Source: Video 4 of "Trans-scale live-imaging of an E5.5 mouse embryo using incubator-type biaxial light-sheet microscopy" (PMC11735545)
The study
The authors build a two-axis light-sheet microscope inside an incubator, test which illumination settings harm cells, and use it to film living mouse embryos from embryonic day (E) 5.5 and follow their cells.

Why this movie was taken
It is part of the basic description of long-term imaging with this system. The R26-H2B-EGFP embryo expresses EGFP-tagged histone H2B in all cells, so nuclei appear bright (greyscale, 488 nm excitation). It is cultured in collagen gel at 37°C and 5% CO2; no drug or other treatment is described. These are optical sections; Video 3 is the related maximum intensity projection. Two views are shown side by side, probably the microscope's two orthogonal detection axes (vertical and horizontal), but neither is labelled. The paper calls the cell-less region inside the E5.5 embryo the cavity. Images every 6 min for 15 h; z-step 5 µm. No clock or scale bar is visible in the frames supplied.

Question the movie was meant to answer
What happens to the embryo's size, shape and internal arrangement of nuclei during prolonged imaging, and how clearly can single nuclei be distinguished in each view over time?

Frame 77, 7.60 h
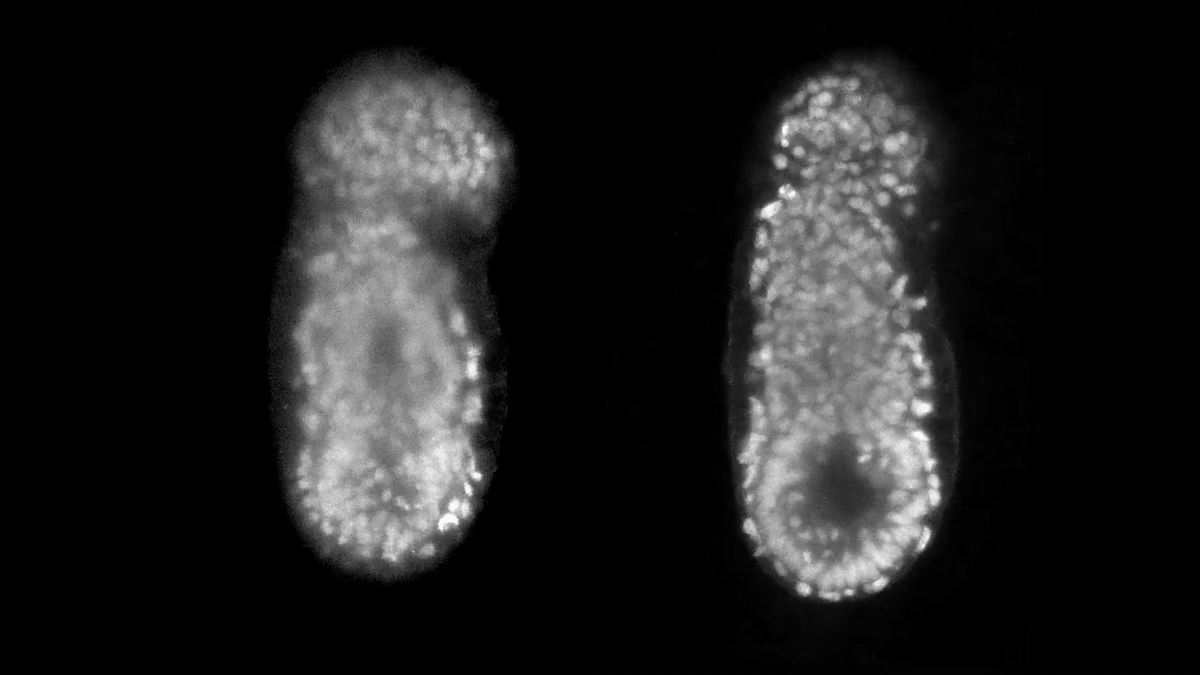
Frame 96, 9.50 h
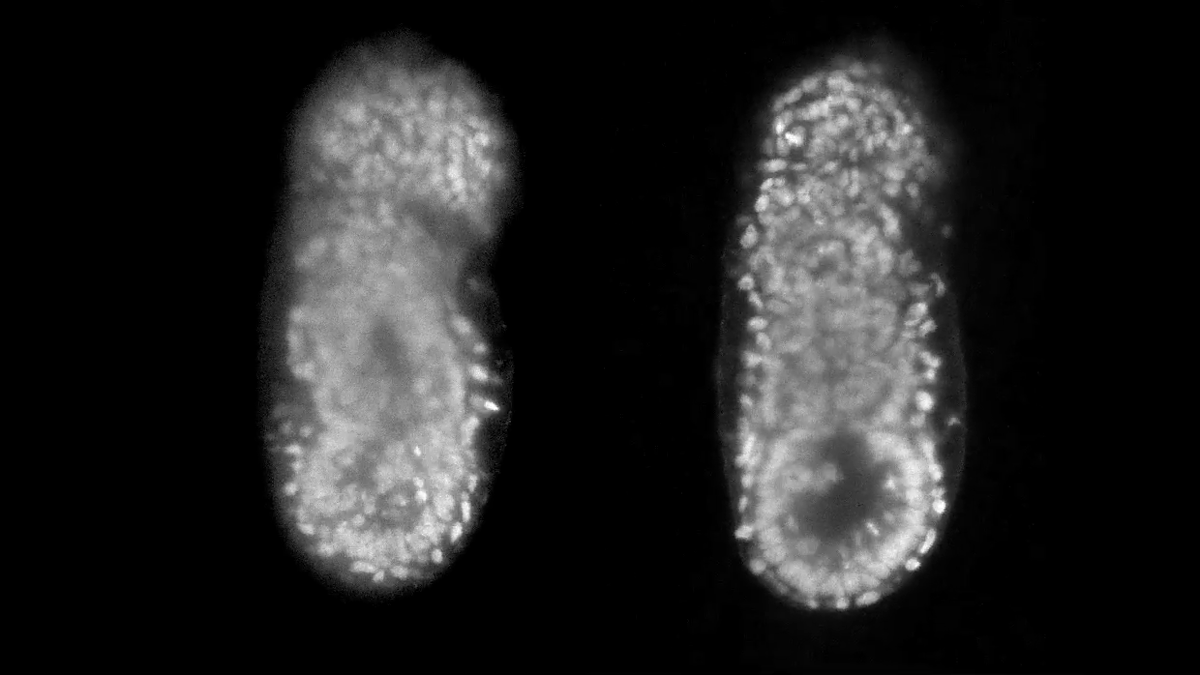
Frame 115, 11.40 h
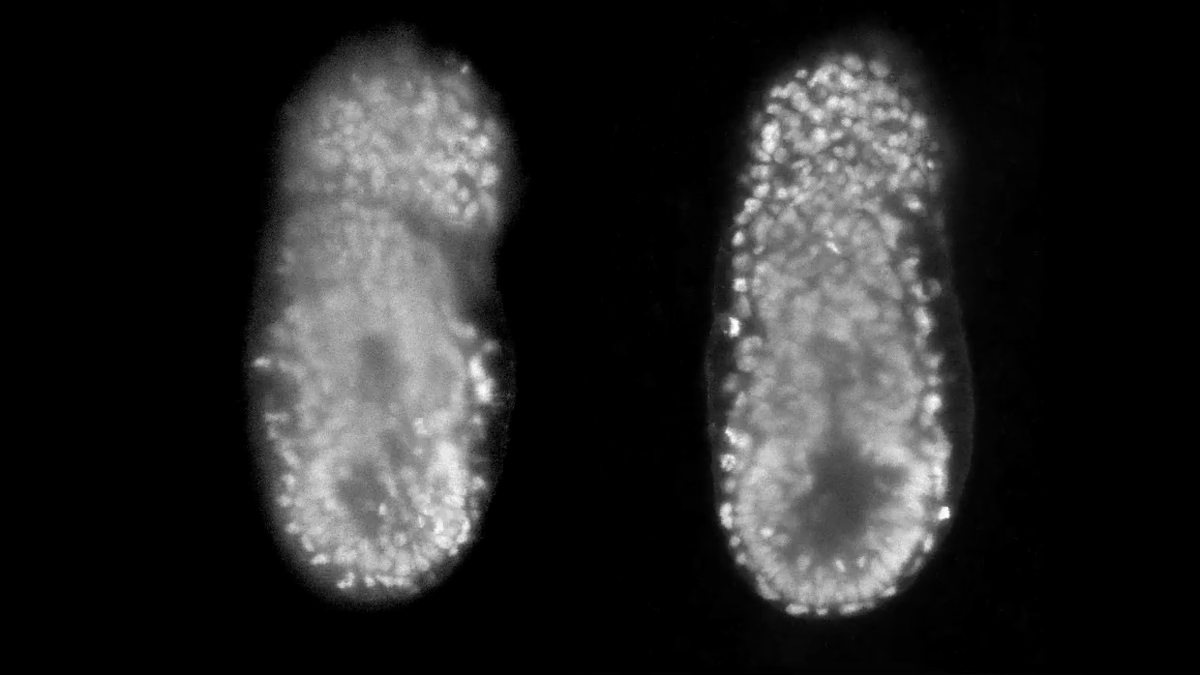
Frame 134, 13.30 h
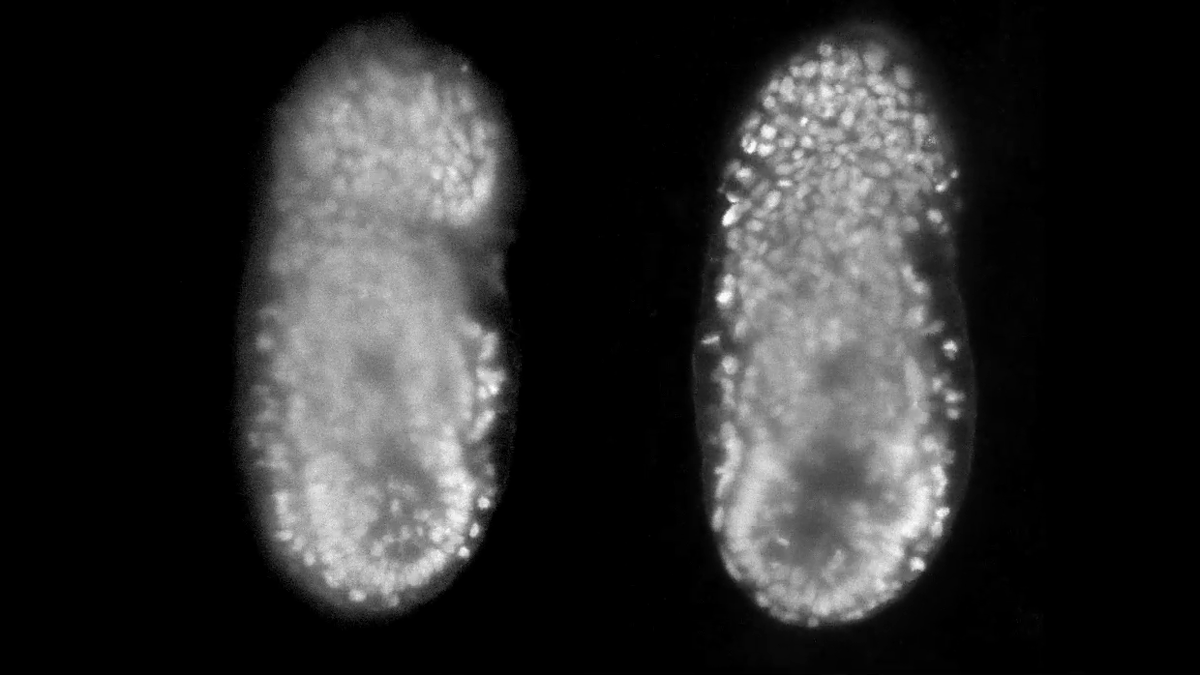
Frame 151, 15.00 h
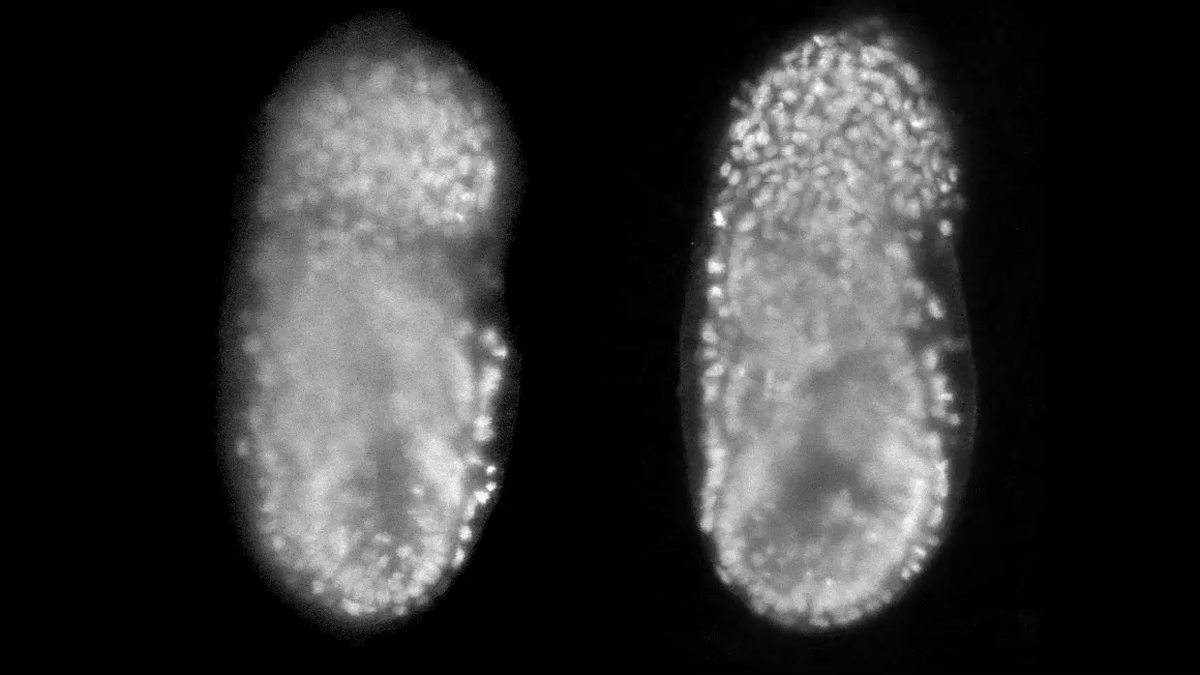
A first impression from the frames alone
Visceral endoderm nuclei move outward before mitosis and back in afterward, with daughters placed along the sheet. Seen: nuclei leave the row toward the outer surface, condense into a plate and return within roughly half an hour (for example 6.6-7.2 h and 9.6-10.2 h). Plates standing across the layer split into two bodies along it (12.1, 13.4, 14.0 and 14.6 h). Known: apical mitosis is established for the epiblast and for many columnar epithelia. Inference: the taller extraembryonic visceral endoderm behaves like a columnar epithelium with mitotic nuclear movement and planar spindles, so it can enlarge to cover the growing embryo without stacking.

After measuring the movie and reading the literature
Mouse embryo outer-layer nuclei divide near the surface
In one mouse embryo, dividing nuclei in the tall outer layer of the upper part lay nearer the outside than their neighbours (clearly in 9 of 12), most pairs split along the sheet (7 of 10), and in only 7 of 10 pairs was a daughter seen to end up deeper again.

What could not be tested comes first. There is no membrane label, no 3D spindle angle and no second embryo with readable divisions: V2 is too coarse, the damaged V6 shows none in the stretch examined, and V3 is the same embryo. My automated baseline of non-dividing nuclei missed the mitoses I can see, so it is not evidence. The result is one embryo, one view and twelve hand-seeded mitoses.

Within that limit, the core observation holds. The outer layer beside the extraembryonic ectoderm has a row of nuclei set back from a faint outline. Condensed chromatin lay 20.7±3.9 px below it, the neighbouring row 37.0±4.3 px; twelve of twelve were shallower, nine by at least 10 px. Measured from each nucleus's own first tracked depth the mean shift is nearer 10 px, so 7-11 µm is the fair range (scale). Outward travel was followed in seven of twelve and began while the nucleus was still dim in four, most clearly R5, 39 to 16 px in 24 minutes. In three others it coincided with brightening, and L1 did not move. Paired anaphase bodies exclude cell death.

The second half of the claim is weaker. Seven of ten pairs split within 21° of the surface; three split at 40°, 54° and 76°. A daughter ended at least 8 px deeper in seven of ten pairs, but in two of these it was the inner body of an oblique split, some had not reached the row when last tracked, and three daughters stayed outward. Radial divisions are harder to see against the bright ectoderm, so the planar share may be inflated. The left view adds one plate.

The best reading is apical mitosis in a tall epithelium. That the outline is the apical surface is inferred. Dim-phase movement favours nuclear movement over rounding alone but does not settle it. Growth without stacking is untested, and the oblique pairs count against a strict version.

In the passages and figures examined (Figs 4 and 5), the source paper plots interkinetic-like movement for epiblast only and says visceral endoderm daughters stay close; the supplementary figures were not opened. The nearest papers opened cover division timing in embryonic visceral endoderm and the static packing of this region. What is left as new is the position and axis of these divisions: a new case of a known kind, as apical mitosis is established in other columnar layers (abstracts).

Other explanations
1) Rounding only: chromatin is carried outward as the cell rounds apically. For: movement coincides with brightening in L8, R1, L5. Against: dim-phase travel in R5, L4, L6, L3. About 35%; needs a membrane label. 
2) Nuclei entering or leaving a single section. For: R2 first appears outward, L2 leaves the section, R4 and R7 unreadable. Against: continuous tracks R5, L4, L8 and the V3 projection. Under 10% for the whole finding, but it limits the return count. 
3) Dying or extruding cells. Against: plates and paired anaphase bodies. Under 5%. 
4) Selection: outward mitoses on a dark background are easier to find, and deep or radial ones are hidden by the bright ectoderm. For: contrast falls with depth. Could inflate both 12/12 and 7/10; cannot be excluded. 
5) Random spindle axis: n=10, projected, p=0.016. About 30%. 
6) Outline is a separate membrane: position relative to neighbours still holds, but 'apical surface' would be misplaced. About 10%.

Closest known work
Nearest opened: PMC11735545 itself (passages read): INM-like movement and apical division in epiblast, VE daughters adjacent. Left as new: apicobasal position and division axis of VE mitoses beside the extraembryonic ectoderm. PMC6553843 (opened by keyword): coordinated divisions in embryonic VE; no passage found on apical position or spindle angle. PMC3274502 (opened by keyword): VE over extraembryonic ectoderm is static with regular packing; same tissue, no apicobasal mitosis found. PMC11511681 (opened by keyword): nothing relevant beyond mitotic epiblast cells after inhibition. Not opened, abstracts only: PMC7342018, apical nuclear migration and planar division in fly wing disc; PMC5702049, INM and daughter separation in intestinal organoids, the closest behaviour; PMC6629654, apical vacuoles in VE.

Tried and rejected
Scripts with no output, probably timeouts: unused. Brightness thresholds picked ordinary nuclei. Automated linking did not recover the mitoses seen by eye (bright windows n=5, excursions 0-1 px), so its quiet baseline is withdrawn. R4, R7 and L2 were unreadable or left the section and are outside the 12. Embryonic-flank condensed figures were also shallow (16 vs 29 px); that interphase set includes epiblast, so neither a regional contrast nor an extension to embryonic VE is claimed. The earlier wording 'most daughters move back in' was withdrawn after counting.

